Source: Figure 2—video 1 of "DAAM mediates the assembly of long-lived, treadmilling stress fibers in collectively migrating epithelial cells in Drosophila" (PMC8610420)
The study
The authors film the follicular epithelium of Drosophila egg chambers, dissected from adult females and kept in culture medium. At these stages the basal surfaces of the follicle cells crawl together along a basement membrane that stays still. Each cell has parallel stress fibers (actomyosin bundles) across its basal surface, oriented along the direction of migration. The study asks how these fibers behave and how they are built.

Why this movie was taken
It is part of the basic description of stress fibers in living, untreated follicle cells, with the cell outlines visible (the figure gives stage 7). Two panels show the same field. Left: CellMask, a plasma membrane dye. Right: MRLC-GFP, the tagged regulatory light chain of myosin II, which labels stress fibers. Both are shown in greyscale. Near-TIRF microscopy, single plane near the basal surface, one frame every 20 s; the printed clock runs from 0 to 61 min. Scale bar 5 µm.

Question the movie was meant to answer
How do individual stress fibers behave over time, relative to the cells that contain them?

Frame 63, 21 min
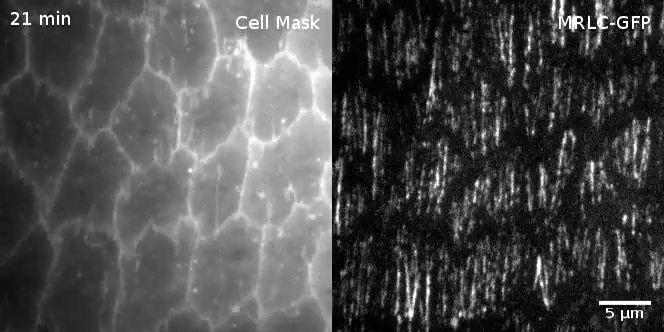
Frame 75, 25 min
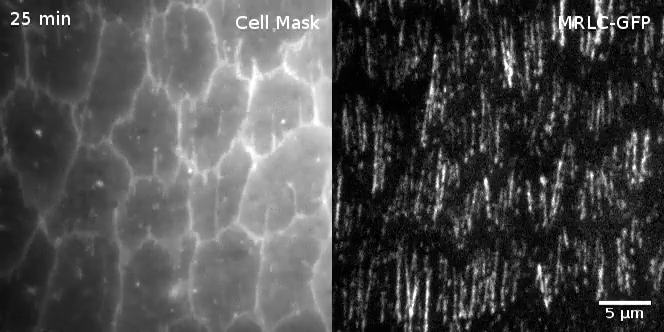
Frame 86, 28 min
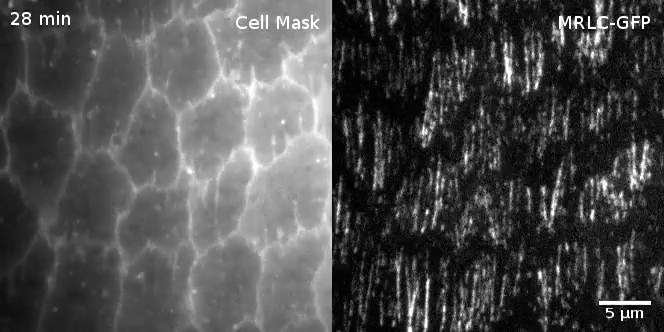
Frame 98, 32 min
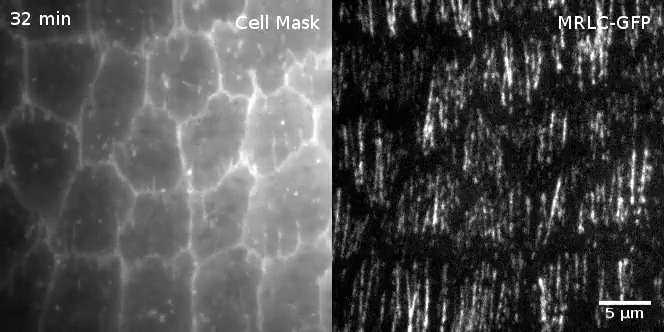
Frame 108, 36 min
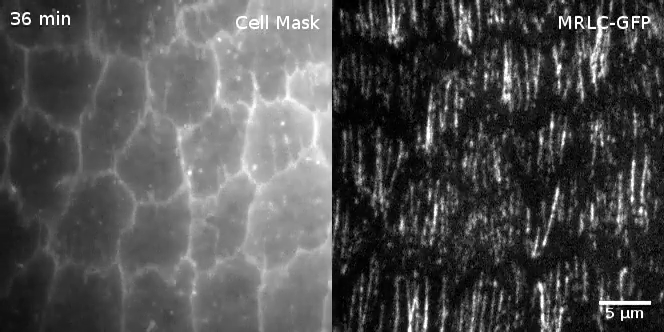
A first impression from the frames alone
A fiber front advances by holds and jumps while its cell moves steadily. Seen: the front tip of this fiber holds nearly still from about 24 to 29 min, lies almost 2 µm farther forward by about 32 min, holds again to about 40 min, then fronts about 2 µm farther on appear by 41 min. The CellMask outlines advance smoothly over the same time. Distances are my estimates by eye. Inference: one step every 8 min or so averages to about the cell's own speed, so a fiber may keep its place in the cell through discrete re-anchoring, with a new front adhesion taking over each time, and not through smooth growth. A step size and dwell time would describe treadmilling more precisely than a mean rate. Filling of gaps behind spots at other fibers (6, 32, 36 and 41 min) fits the same cycle.

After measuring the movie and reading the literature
Stress fibers grow forward piece by piece
In crawling fly egg-chamber cells, the myosin front of a stress fiber stays put for minutes and then advances when a separate piece lights up ahead and joins it; this is the piece-by-piece growth the source paper already describes, without a fixed 2 µm, 8 min step.

The first reader saw a real event in one fiber. Its myosin front stays at nearly the same place from about 24 to 29-32 min. A separate spot brightens about 1.5 µm ahead, the gap fills, and the fiber reaches the new position by 33-34 min. It holds until about 39 min, then weaker material appears farther on, partly in a neighbouring strand. One strict threshold gives two advances of 1.61 and 1.66 µm. Step models win in 6 of 6 settings, but the other five give three to five changes, some backward.

Holds followed by jumps are common: 59 of 67 thinned fronts, against 10 of 67 membrane edges, although the edge tracker favours smoothness. The count falls to 29 of 46 at the strictest threshold. The reader's rhythm is not typical. Median forward steps are 0.73-0.87 µm and dwells 3.3-4.0 min, and both vary widely; still, 24 of 67 fronts include at least one large, long step. The paper's adhesion density and migration speed predict about 1 µm every 3.8 min.

The cause in this fiber is untested, because the movie has no adhesion label and none of the movies opened shows actin. Simulation excludes a uniformly bright smooth front seen through noise, but randomly beaded myosin gives the same staircase. My match of paxillin and myosin onsets was weak, and paxillin steps were larger than myosin steps. Support for adhesion addition comes from stationary paxillin traces in Figure 4-video 1 (9 of 9 columns step) and from the authors' two-color kymographs. In the CK-666 movie net front advance vanishes, but 3-6 of 10-11 columns still register a hold and jump, with half of all steps backward. Jumps alone are therefore not specific; sustained forward addition is what depends on migration, as Figure 5 reports.

The re-anchoring account is the central result of the source paper: segments and adhesions are added at the front, stay stationary, and the former front adhesion becomes internal (Figures 2F and 4A, C, F). What I did not find is a table of step size and dwell. That is a small addition, largely implied by published adhesion spacing. The observation stands, the explanation is right in kind but already published, and the 2 µm, 8 min cycle should not be generalized beyond this fiber.

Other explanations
(1) A characteristic 2 µm, 8 min step or clock: about 4%. Against: medians 0.73-0.87 µm and 3.3-4.0 min, dwell CV 0.51, step CV 0.67. For: 24 of 67 fronts have at least one large, long step, and random bead spacing also predicts some.
(2) Smooth, uniformly bright front made jumpy by noise: about 2%. 60 simulated smooth fronts gave no still windows and none above 0.5 µm/min, against 33% and 14.7% in the data.
(3) Steady actin growth with patchy myosin, which partly overlaps the main account: about 15% for this fiber. Untested for want of an actin label. Simulated randomly beaded fronts give 0.78 µm, 3.3 min and 29% still windows, so the staircase does not distinguish it.
(4) Drift, repeated frames, splicing: <1%.
(5) Basal myosin pulses: about 2%. Reported from early stage 9 to 10B; here position advances, although intensity thresholds may add some backward steps.

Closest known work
PMC8610420 (source, opened): nearest. Same cells, same front addition, same stationary traces, same model. Left as new: only rough front step and dwell values (about 0.9 µm, 3.7 min) and one fiber at about 1.6 µm, 7 min. PMC5399299 (opened, passages): basal myosin oscillation, early stage 9-10B; different stage and an intensity rhythm, not a front advance. PMC4714978 (not opened; abstract opening only): ventral stress fiber assembly and elongation controlled at focal adhesions at their ends in cultured cells; no internal-adhesion treadmilling in the part read. PMC4167701 (not opened; abstract opening only): filopodia shaft adhesions mature with lamellipodium advance and retraction; not stress fiber treadmilling.

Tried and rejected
Panel phase correlation as a drift measure: mixes moving cells with fixed illumination. Regular clock: rejected on spread. Smooth-front null: rejected; beaded nulls not rejected. Paxillin/MRLC onset match: weak, came out against step-by-step support. CK-666 as a clean zero for hold-jump counts: failed (3-6 of 10-11 columns); only net advance separates it. My first wording, that forward staircases are largely absent there, rested on looking and is narrowed. Some automatic fronts jump between strands (overlays).

